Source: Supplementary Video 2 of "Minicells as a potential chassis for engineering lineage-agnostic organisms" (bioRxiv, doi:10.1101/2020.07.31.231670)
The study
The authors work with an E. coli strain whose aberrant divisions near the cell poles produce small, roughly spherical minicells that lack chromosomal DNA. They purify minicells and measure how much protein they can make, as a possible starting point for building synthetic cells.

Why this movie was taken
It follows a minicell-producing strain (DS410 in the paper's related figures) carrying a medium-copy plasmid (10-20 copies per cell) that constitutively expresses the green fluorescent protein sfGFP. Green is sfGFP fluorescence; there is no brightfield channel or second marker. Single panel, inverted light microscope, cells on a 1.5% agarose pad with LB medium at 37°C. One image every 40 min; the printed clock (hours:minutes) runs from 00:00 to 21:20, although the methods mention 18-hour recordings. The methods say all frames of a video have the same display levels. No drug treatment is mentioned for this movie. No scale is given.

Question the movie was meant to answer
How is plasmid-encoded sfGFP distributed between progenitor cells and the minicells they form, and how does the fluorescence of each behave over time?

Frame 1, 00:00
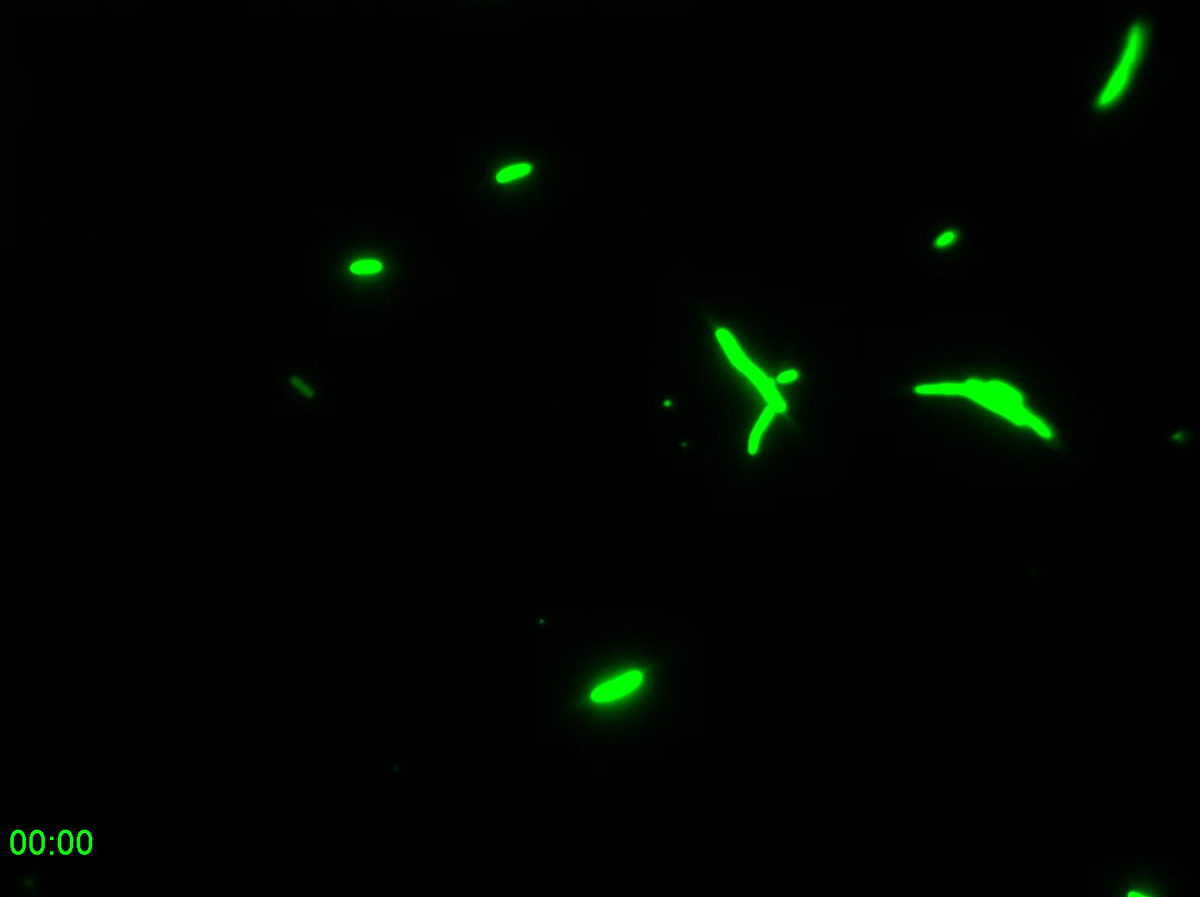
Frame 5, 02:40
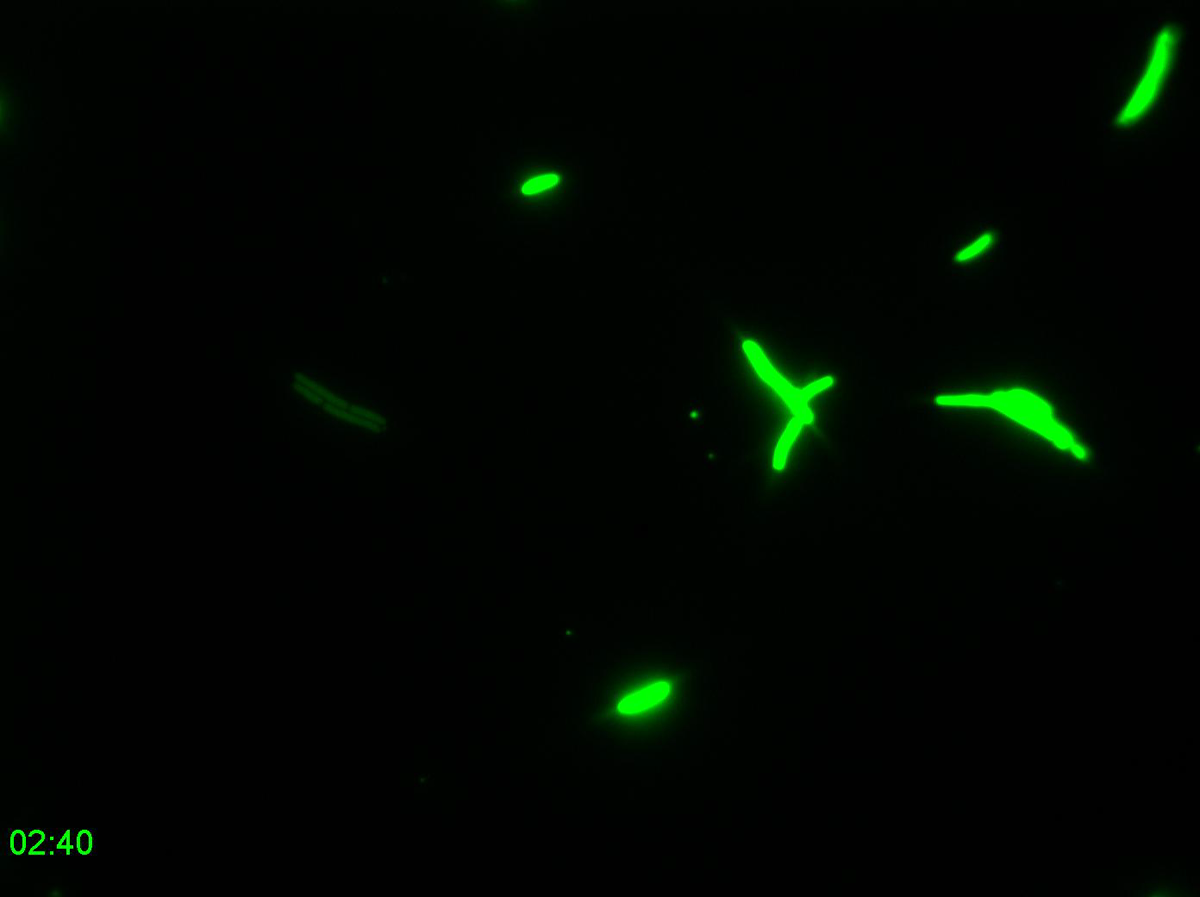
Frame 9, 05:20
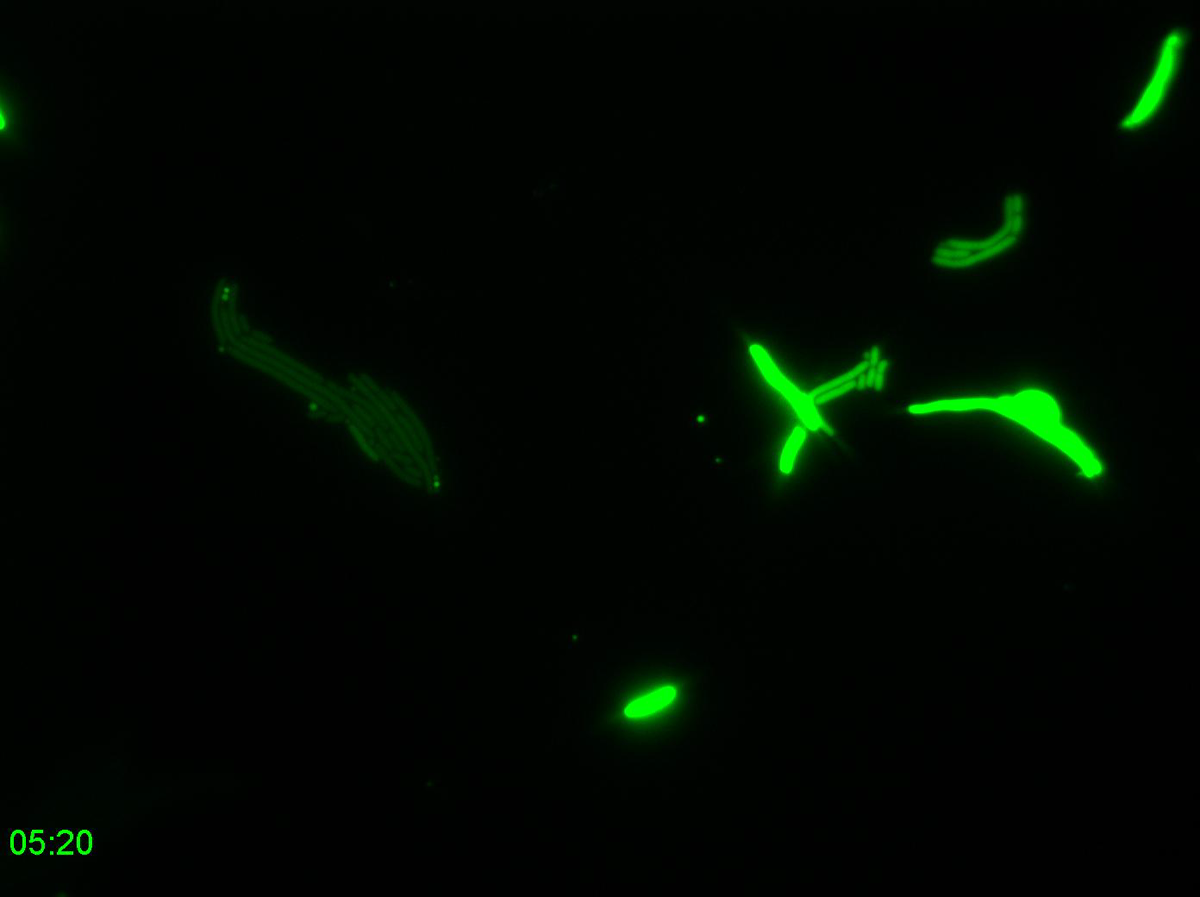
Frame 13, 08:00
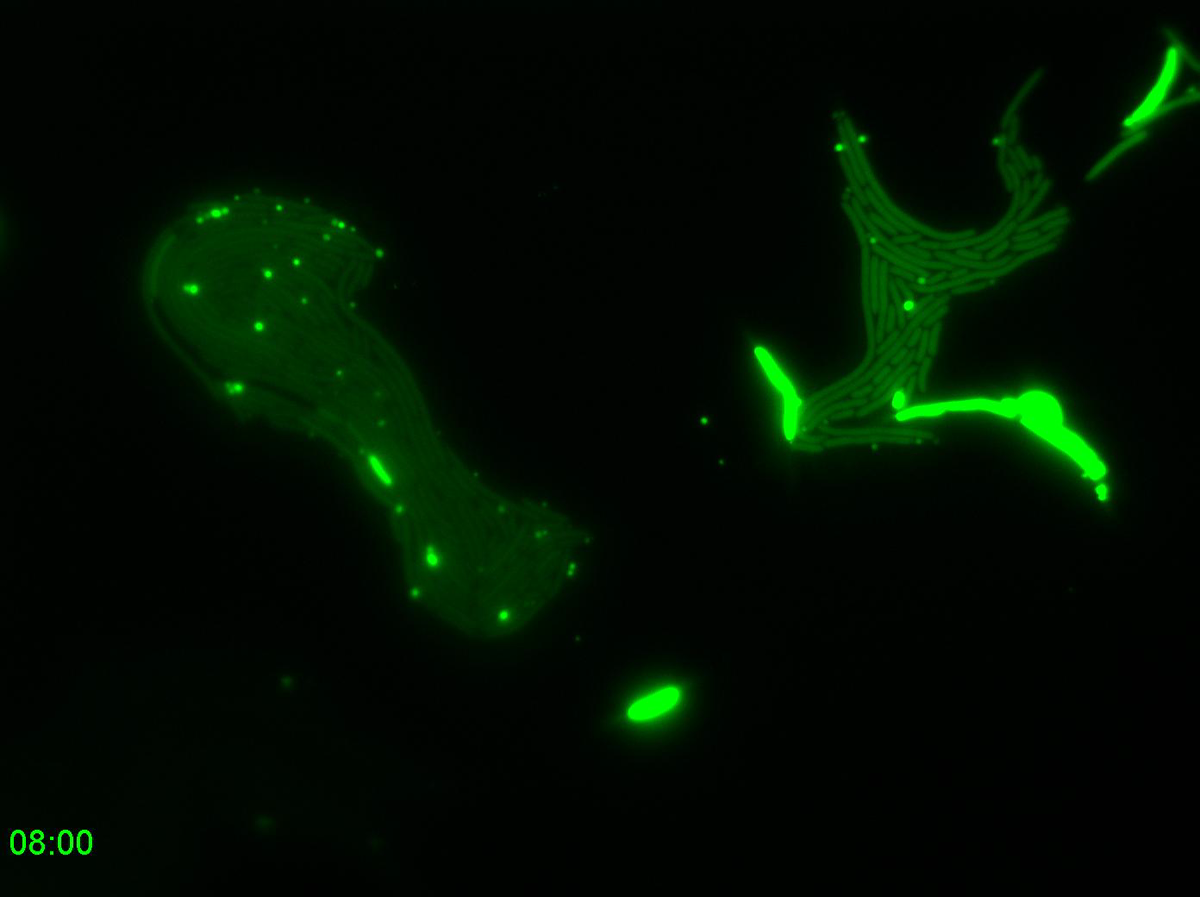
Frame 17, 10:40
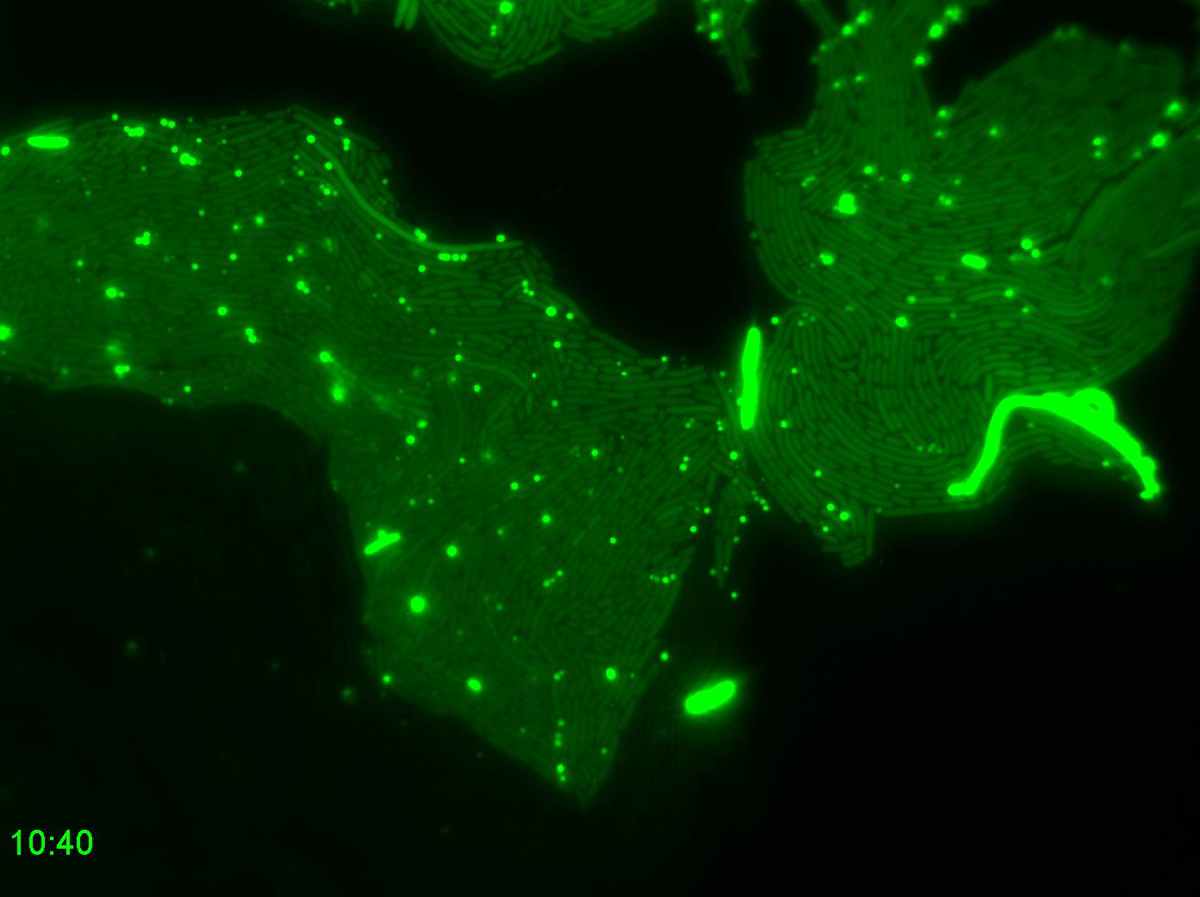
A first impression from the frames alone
Minicells and a probably arrested rod gain sfGFP faster than loss of dilution alone predicts. Seen: one marginal minicell-like spot gains about fourfold total signal in 80 min (notes), and a short rod goes from moderately brighter than its neighbours to display saturation in one 40-min step. Inference: the colony's area grows about sixfold in 160 min, so its growth rate is about 0.011 per min. A cell that stops growing but keeps the parental synthesis rate per volume should gain only about 0.45 of the steady-state level per 40 min, or 0.9 in 80 min. Both objects seem to exceed this, which suggests more plasmid or expression capacity per volume, not just escape from dilution. Enrichment of plasmids at the pole before pinching off, or continued plasmid replication after arrest (known for ColE1-type origins), could cause it. Refocusing, a second minicell joining the spot, or continued enlargement of a nascent minicell are the main alternatives.

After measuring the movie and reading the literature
One rod and some minicells brighten unexpectedly fast
In one bacterial colony carrying a green-protein plasmid, the single bright rod followed, and 5 of 9 minicells followed by eye, brightened in at least one 40-minute step by more than twice what simply stopping growth predicts, though why is untested and 4 of 9 minicells did not.

What could not be tested comes first: no marker shows plasmid or DNA, the rod's arrest and ancestry are not established, and the only other movie has no fluorescence.

Minicells do not grow, so stable sfGFP is no longer diluted. Colony area rises 6.5-fold between frames 9 and 13, so an arrested body with unchanged synthesis per volume should gain 0.41-0.55 colony units per 40 min.

One rod was followed, chosen because it was bright. In frame 11 there is no bright rod and no local excess light. In frame 12 it stands unsaturated about 2.3 units above the colony; in frame 13 its centre clips and scaling the flanks adds about 2.8; by frame 14 the rise slows to about 0.9, with a poorer fit. A stationary speck falls meanwhile, and mild defocus cannot create integrated light. Brightfield in Fig. 3 shows an intact, slightly pale rod at frame 14. Its measured length, 32 then 37 px, leaves open that it was still growing.

The named minicell does gain fourfold, but unevenly: 3329, 9374, 12234, 13690. Only 1 of its 3 steps beats the model. Across 9 minicells linked by eye, 6 of 25 steps, in 5 of 9 minicells, reach one unit or more; 4 of 9 never do. Five of the six large steps come at or just after first detection, which suits unfinished filling or overlap as well as strong expression. Older unsaturated spots are nearly flat.

By inference, the rod had unusually high expression per volume. Brighter rods on the same margin in frames 8-10 may mean that its parent already expressed above average; this raises the null but not to the measured steps. Polar, nucleoid-excluded plasmids (PMC3902917), wide copy-number variation and higher copy number and reporter in arrested populations (PMC7935883), or loss of the chromosome could each explain it; nothing here separates them.

The nearest paper is the source itself: it shows this colony and reports that minicells intensify, vary widely and gain nearly threefold in two hours. What is left is the comparison with lost dilution and one unremarked rod.

Verdict: the brightening is seen. Gain beyond lost dilution is well supported for 1 of 1 rod, and for at least one step in 5 of 9 minicells, without volume correction. Extra plasmid or capacity is untested. This is a modest case of known heterogeneity; unsaturated 5-min imaging with DNA and plasmid labels would decide it.

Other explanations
1) Nascent minicell still filling or enlarging, or bodies overlapping: about 45% for the named minicell. For: new in f9; sigma 2.6 to 3.2; five of six large minicell steps come at or just after first detection; crowded dark bodies in brightfield at 400 min; the lower-tip spot is double. Against: amplitude also doubles. Not excluded by 40-min sampling.
2) Refocusing or display change: under 5%. Focus does soften f10-f13, but the speck falls and local integrated light rises.
3) Plain escape from dilution: 5-10% for the rod; fits the named minicell's later steps and several others.
4) Maturation of inherited sfGFP: under 10% as main cause of the rod; a real contributor in minicells by the paper's chloramphenicol test.
5) Bright cell arriving unseen: 5-10%; none free nearby in f11, and it brightens again after appearing.
6) Candidate causes of high expression, not separable here: anucleate rod (known from min mutants by memory, not found by search; about 35%), inherited high copy number or over-replication (about 45%), other 20%.

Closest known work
Nearest: the source preprint 10.1101/2020.07.31.231670 (opened). Same: this colony, minicells intensifying above progenitors, wide variation, early rise then flattening. Left as new: the comparison with lost dilution, and one unremarked rod.
PMC7935883 (opened, passages): broad single-cell copy number (p15A mean 9, s.d. 11; many cells at 4x the mean or more); stationary phase raises copy number to 17 and YFP. Supplies the mechanism; no minicells, no such time course.
PMC3902917 (opened, passages): ColE1-type plasmids sit in nucleoid-free poles, replicate stochastically, and this is linked to their presence in minicells; no expression rate.
PMC7104398 (opened, passages): chromosome-free cells express plasmid circuits; no rate test in the passages. PMC5543166 (opened, search words gave no match). PMC10960800 (abstract only): copy-number variability gives expression noise. Anucleate rods of min mutants: memory only.

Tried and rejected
Hidden rod in f11: summed light in growing radii, no excess. Upward display drift: speck falls. Saturated rod: flank scaling, acceptable for f13, poorer for f14. Automated linking works only after the colony slows and drops saturated spots, so it does not test early gains. Arrested-lobe medians as a rate standard rejected: one lobe dims after f22 while others brighten, confounded by focus and crowding. My first report called the two tip spots flat; corrected, as both rose earlier (lower tip amplitude 36, 74, 127 in f7-f9; upper-left pair about 96 to 126 in f9-f10). Brightfield not quantified: figure not in the sandbox. Not run: ancestor tracing, volume correction.

